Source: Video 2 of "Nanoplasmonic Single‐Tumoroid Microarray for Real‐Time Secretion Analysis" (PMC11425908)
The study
The authors place single colorectal cancer tumoroids in PDMS microwells on a gold nanohole sensor chip, to follow VEGF-A secretion, size and movement together under normoxia, hypoxia, or hypoxia after actinomycin D.

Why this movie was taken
It is the bright-field record of one tumoroid grown from the human HCT116 line, in 1% oxygen without drug, at 37 °C. There is no fluorescent marker; secretion is measured separately by spectroscopy. The single panel is cropped to one unit: a central tumoroid well, joined on each side by a micropillar channel to a smaller detection well. The pale vertical band over the left detection well is probably the highlighted spectrometer slit. 10× objective, one image per 10 min, printed clock 0 to 20.39 h, scale bar 100 µm.

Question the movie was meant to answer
How do the tumoroid's size, shape and position behave over time in this condition, and what happens in the side wells?

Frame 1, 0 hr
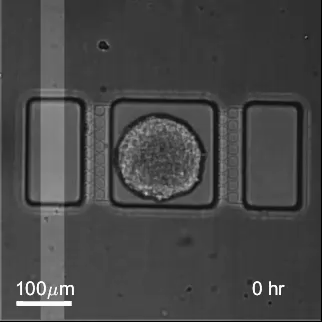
The tumoroid is a compact ball of HCT116 colorectal carcinoma cells, held together mainly by E-cadherin junctions and cortical tension, which minimise its surface and round it up. Oxygen and nutrients reach its core only by diffusion, so outer cells are typically better supplied and more proliferative than inner ones. In 1% oxygen, HCT116 cells are known to stabilise HIF-1α, shift toward glycolysis and raise VEGF-A transcription. Secreted VEGF-A should diffuse between the micropillars, which hold back the tumoroid, to the gold nanohole surface of the side wells. The experiment asks whether the cells keep growing, stay cohesive and hold their position while under this stress.

At the start the tumoroid is intact and nearly spherical, about 160 µm across, and fits within its well with little room to spare. Its outline is well defined, with a few cells or fragments protruding at the lower edge and right flank, perhaps loosely attached or being shed. The darker centre mostly reflects the longer light path through stacked cells, so it is not evidence of necrosis. Both detection wells are free of visible cells; dissolved VEGF-A would be invisible here, so their emptiness says nothing about secretion.

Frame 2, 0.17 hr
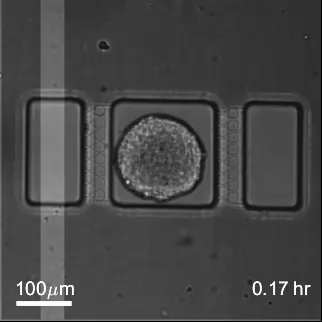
The tumoroid stays cohesive and in place over these ten minutes, and only its surface cells change detectably. The small protrusions on the lower margin and lower right flank look flatter, while the one on the right flank persists and no fragment has come free. This slightly weakens the idea that these cells were being shed. They may instead be surface cells that are still attached, changing shape as actomyosin contracts and junctions adjust, although a slight focus change could look similar.

A second bright, rounded spot has appeared on the lower left rim, beside one that was already there at the start, nearer the bottom. They could be rounded cells, blebs or simply refractive edges, and one frame cannot separate division from death.

Overall size is essentially unchanged, as expected when HCT116 cells typically take most of a day to double. HIF-1α can accumulate within minutes, but VEGF-A output usually rises over hours. Both detection wells remain free of cells.

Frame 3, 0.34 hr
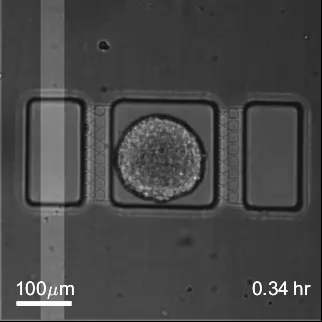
The tumoroid holds its size, position and cohesion, while its surface cells keep making small adjustments. The newer bright spot on the lower left rim has vanished, the older one nearer the bottom stays where it was, and the lower right rim now has a brighter spot of its own. A cell rounded for mitosis usually stays round for about half an hour or more, so the spot lost within ten minutes is more likely a brief bleb, or a cell edge that tilted and stopped refracting light toward the lens. The spot that has stayed for twenty minutes could be a rounded cell or a fixed refractive edge. None of them can be counted as a division or a death.

The low bulge on the underside and the small projection on the right flank both remain attached, which further weakens the shedding idea. Junctions and cortical tension are probably still holding these cells in the aggregate. No cells have entered either detection well, and twenty minutes is too short to judge how hypoxia affects growth.

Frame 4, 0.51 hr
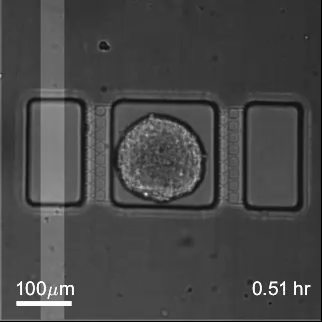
A surface cell, or part of one, has pushed out at the top of the tumoroid, making a small peak under 10 µm high where the margin was smooth ten minutes earlier. That is smaller than a typical rounded HCT116 cell, so it may be a bleb, in which cortical actomyosin pressure forces the membrane outward, or a cell bulging partway out of the surface layer. A cell starting to detach is also possible; whether the peak retracts, persists or comes free should help separate these.

The long-standing bright spot on the lower left rim has become brighter without moving, while the one at the lower right rim has dimmed. A spot that holds its place for half an hour fits one rounded cell or a refractive cell edge better than repeated blebbing, and there is no sign that bright, possibly dying cells are accumulating.

The underside bulge and right-flank projection stay attached, and the tumoroid keeps its overall size and position. Activity is therefore confined to its surface, with no cells visible in either detection well.

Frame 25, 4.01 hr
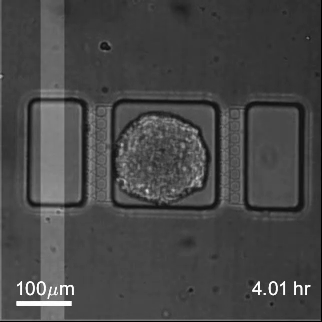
The tumoroid has expanded and its surface has loosened over these three and a half hours, while its cells remain one cohesive mass. It is about 6-8% wider, roughly 167 µm across, and now nearly touches the left and lower walls. For a sphere, that means about 20-25% more volume, whereas well-fed HCT116 monolayers doubling every 19 h (PMC6218095) would gain about 16% in this time. Flattening or looser packing therefore probably adds to any proliferation. The centre is also less dark relative to the margin, as expected if the ball is flattening, although focus could contribute.

The top peak and the right-flank projection first rounded into small bright beads, which lasted about an hour, and then sank back by 2-2.5 h without leaving a free cell. That is too long for an ordinary bleb and favours partly extruded cells that were taken back in. The margin has since become angular, with shoulders at the upper right and lower right, where local cortical tension or adhesion has probably weakened or neighbours have rearranged.

The faint ring in the right detection well faded in at one fixed spot. A similar blur grew outside the wells at the same time, so an out-of-focus deposit or droplet is likelier than an arriving cell.

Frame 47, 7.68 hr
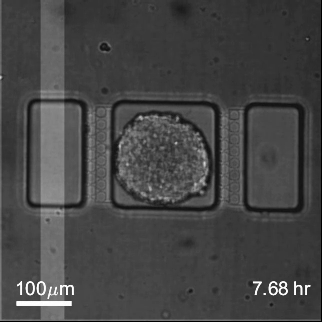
The tumoroid remains one cohesive mass and is, at most, growing slowly, while its surface cells keep remodelling. It is now about 170 µm across, only 2-3% wider than at 4 h. That gain lies mainly on the right and lower-right flanks, where there was still free space, so the nearby left wall may be directing expansion. A change this small is close to the margin's own fluctuations and could include flattening, so it neither proves division nor shows that hypoxia has slowed growth.

The upper-right shoulder has smoothed into an arc; junction remodelling and cortical tension probably drew those cells back in. The right flank put out a projection again at about 5 h, which beaded at its tip by 5.7 h and was gone by 6.4 h. A separate bead then stood at the lower right for about an hour before sinking back. Over the last half hour, a rounded bump on the top margin flattened and another bead emerged at the lower right, still touching the mass. Beads that last this long fit partial extrusion better than ordinary blebs; shedding is not established.

Neither detection well contains a clear cell.

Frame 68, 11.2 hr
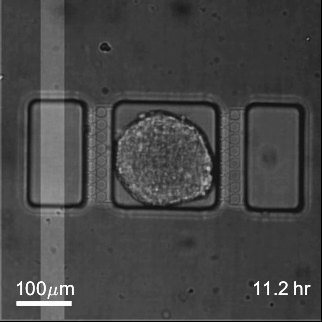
The tumoroid is still cohesive and has spread into its remaining free space, its right flank reaching the wall on the pillar side at about 9 h and staying against it. It measures about 175 µm across the channel axis and 170 µm the other way, only 2-3% larger than at 7.7 h. Scaled as a sphere, the gain since the start is roughly 30-45%, depending on where the edge is drawn. That is compatible with continued HCT116 proliferation at 1% oxygen, although flattening or looser packing could contribute.

The outline has become lopsided: the right flank bulges while the lower-right margin has straightened into a facet that leaves the well corner empty. Surface tension probably keeps cells from filling that corner, while rearrangement or growth pushes the flank outward.

The lower-right bead is no longer distinct and no free cell lies beside it, favouring retraction or reincorporation. Small new beads sit along the upper margin; blebs or partly extruded cells would both fit. No clear cell has crossed the pillars into either detection well.

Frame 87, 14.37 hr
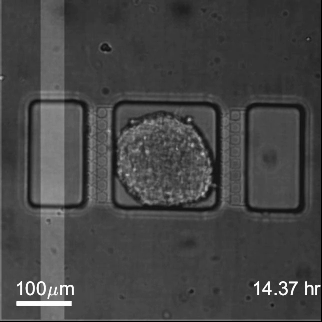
The tumoroid has reshaped over these three hours without a measurable gain in outline, staying near 173 by 170 µm. With its flanks and underside at or near the walls, further growth could be going upward, out of view; slower proliferation, tighter packing or cell loss would look similar. The empty lower-right corner has partly filled as that facet rounded out, while the upper-right and lower-left margins have flattened. Cells under cortical tension have probably redistributed the mass, since the interior texture neither turned nor jumped as it would in a roll.

A bright bead on the upper-right margin has stood at nearly the same place for about three hours. Ordinary blebs usually retract within a minute or two, so this is more likely a rounded, partly extruded cell or a dying fragment. From about 13 h, fine strands have bridged the gap between the top margin and the wall. They could be filopodia, or tethers and retraction fibres anchored to the wall. A tiny projection also reaches toward the wall at the lower right flank.

In the last half hour a bright body about 5 µm wide appeared on the pillar side of the left wall and shifted roughly 18 µm along it. It could be a cell fragment or the tip of a protrusion. It did not reach the detection well, and neither well contains a clear cell.

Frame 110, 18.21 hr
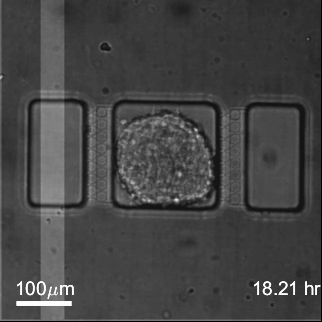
The tumoroid has nearly reached a plateau in outline, about 175 by 172 µm, while its cells keep redistributing and its margin grows rougher. Its width has stopped at the walls and its projected area has crept up only about 2-4% in four hours. Proliferation may be slowing as oxygen and space become limiting, but upward growth, compaction or cell loss could also hide ongoing division.

The mass now bulges further into the upper-left corner, while the lower-right has hardly changed. The flattened upper-right margin rounded out again within about the first hour and has stayed so. That is fast for growth alone, so cell rearrangement or local contraction is more likely. The long-lived upper-right bead sank into the margin at about 16 h, after more than four hours, leaving no free body, which favours a partly extruded cell being taken back in.

A small bead has stood just off the upper-left margin for about three hours, and a bright rounded body has sat on the lower margin for nearly as long. Each could be an extruded cell or a dying fragment, still tethered or newly shed. The strands between the top margin and the wall remain, with a second set beside them, and small lobes fringe the lower left. Strands that last for hours suit tethers or retraction fibres better than short-lived probing filopodia. No invasion is visible: neither detection well contains a clear cell.

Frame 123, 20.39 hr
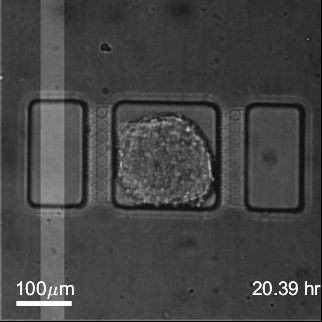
The tumoroid finishes as one cohesive mass that is moulding to its well rather than enlarging: its outline is still about 177 by 170 µm, but it now looks squarer. Its upper-left shoulder has filled out toward the wall as a low-contrast sheet with almost no dark rim, so those cells are probably spreading thinly along the well floor or wall. The upper-right margin has meanwhile flattened into a slope. Cells or tension have probably been redistributed without measurable growth.

The surface cells first beaded up along the top and upper-right margin, then drew into a smoother edge over the last half hour. That reversal suits transient rounding and re-spreading driven by actomyosin and adhesion better than steady cell loss. The bead off the upper-left margin lasted until about 19 h, when the spreading shoulder reached it; no free cell is visible there now, so reincorporation is likelier than shedding.

A fine strand still joins the top margin to the wall at nearly the place where one stood at 13 h, which suits an anchored tether. No clear cell has entered either detection well. After 20 h, hypoxia has neither dispersed nor visibly shrunk the tumoroid; its VEGF-A output cannot be read here.

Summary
The tumoroid is a cohesive ball of HCT116 cells, probably held round by E-cadherin junctions and cortical actomyosin tension. In 1% oxygen these cells are known to stabilise HIF-1α and make more VEGF-A, which should diffuse through the pillars to the sensor wells.

At 0 h the tumoroid was nearly spherical, about 160 µm across, and over the first half hour only its surface changed. It widened to about 167 µm by 4 h, 170 µm by 7.7 h and 175 by 170 µm by 11.2 h; its right flank had reached the wall at about 9 h. Its width then stopped at the walls, ending near 177 by 170 µm at 20.39 h, while its projected area crept up a few per cent as corners filled. The early gain was faster than doubling alone would give, so flattening or looser packing probably contributed.

Throughout, surface cells formed bumps, beads and facets that came and went, some lasting hours. The mass was lopsided by 11 h, and by 20.39 h it had a squarer form moulded to the well.

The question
The movie answers this partly. In equivalent diameter, the tumoroid grew about 13-15%, roughly three quarters of it by 11.2 h, and did not visibly shrink or disperse. Dispersal would have shown: in the companion movie after actinomycin D, the margin breaks into many rounded bodies. Its shape went from round (0 h) to lopsided (11.2 h) to squarish (20.39 h). It stayed in its well, its centre moving only a few micrometres, and its interior texture showed no abrupt roll or large in-plane turn.

No clear cell was seen in either side well. A small bright body appeared on the pillar side of the left wall at 13.9-14.4 h and did not reach the detection well. The ring in the right well faded in at one fixed place over the first hours and darkened. A similar blur grew outside the wells, so it is probably an out-of-focus deposit or droplet. VEGF-A is invisible here. Height is unseen, so volume and proliferation remain unresolved. The companion normoxic tumoroid also beads and facets against its wall, so these changes are not specific to hypoxia, and one tumoroid per condition cannot show what hypoxia caused.

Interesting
1. The tumoroid may be flattening or spreading. The brightness of its centre rose from about two thirds of the margin's at 0 h to nearly nine tenths at 20.39 h, and its dark rim faded at the upper left, where a thin sheet spread into the corner from about 19 h. Falling surface tension or stronger wall adhesion could cause this; focus change could too. Confidence is moderate for the shape change, low for the cause. Confocal height measurements, non-adhesive wells and mild myosin inhibition would test it.

2. The surface beads came and went without clearly leaving free cells, even when they lasted hours: one at the upper right from about 11.4 to 16 h, another off the upper left from about 15 to 19 h. Partial extrusion followed by reincorporation would fit, although small fragments could have left focus. Confidence is moderate. Faster 3D imaging with membrane, caspase and mitosis reporters would separate blebbing, death and division.

3. Fine strands joined the top margin to the wall from about 13 h, and one stayed at nearly the same place until 20.39 h. Such persistence suits adhesive tethers or retraction fibres better than probing filopodia; debris is possible. Confidence is low. LifeAct imaging in normoxia and hypoxia, in larger and smaller wells, would test this.

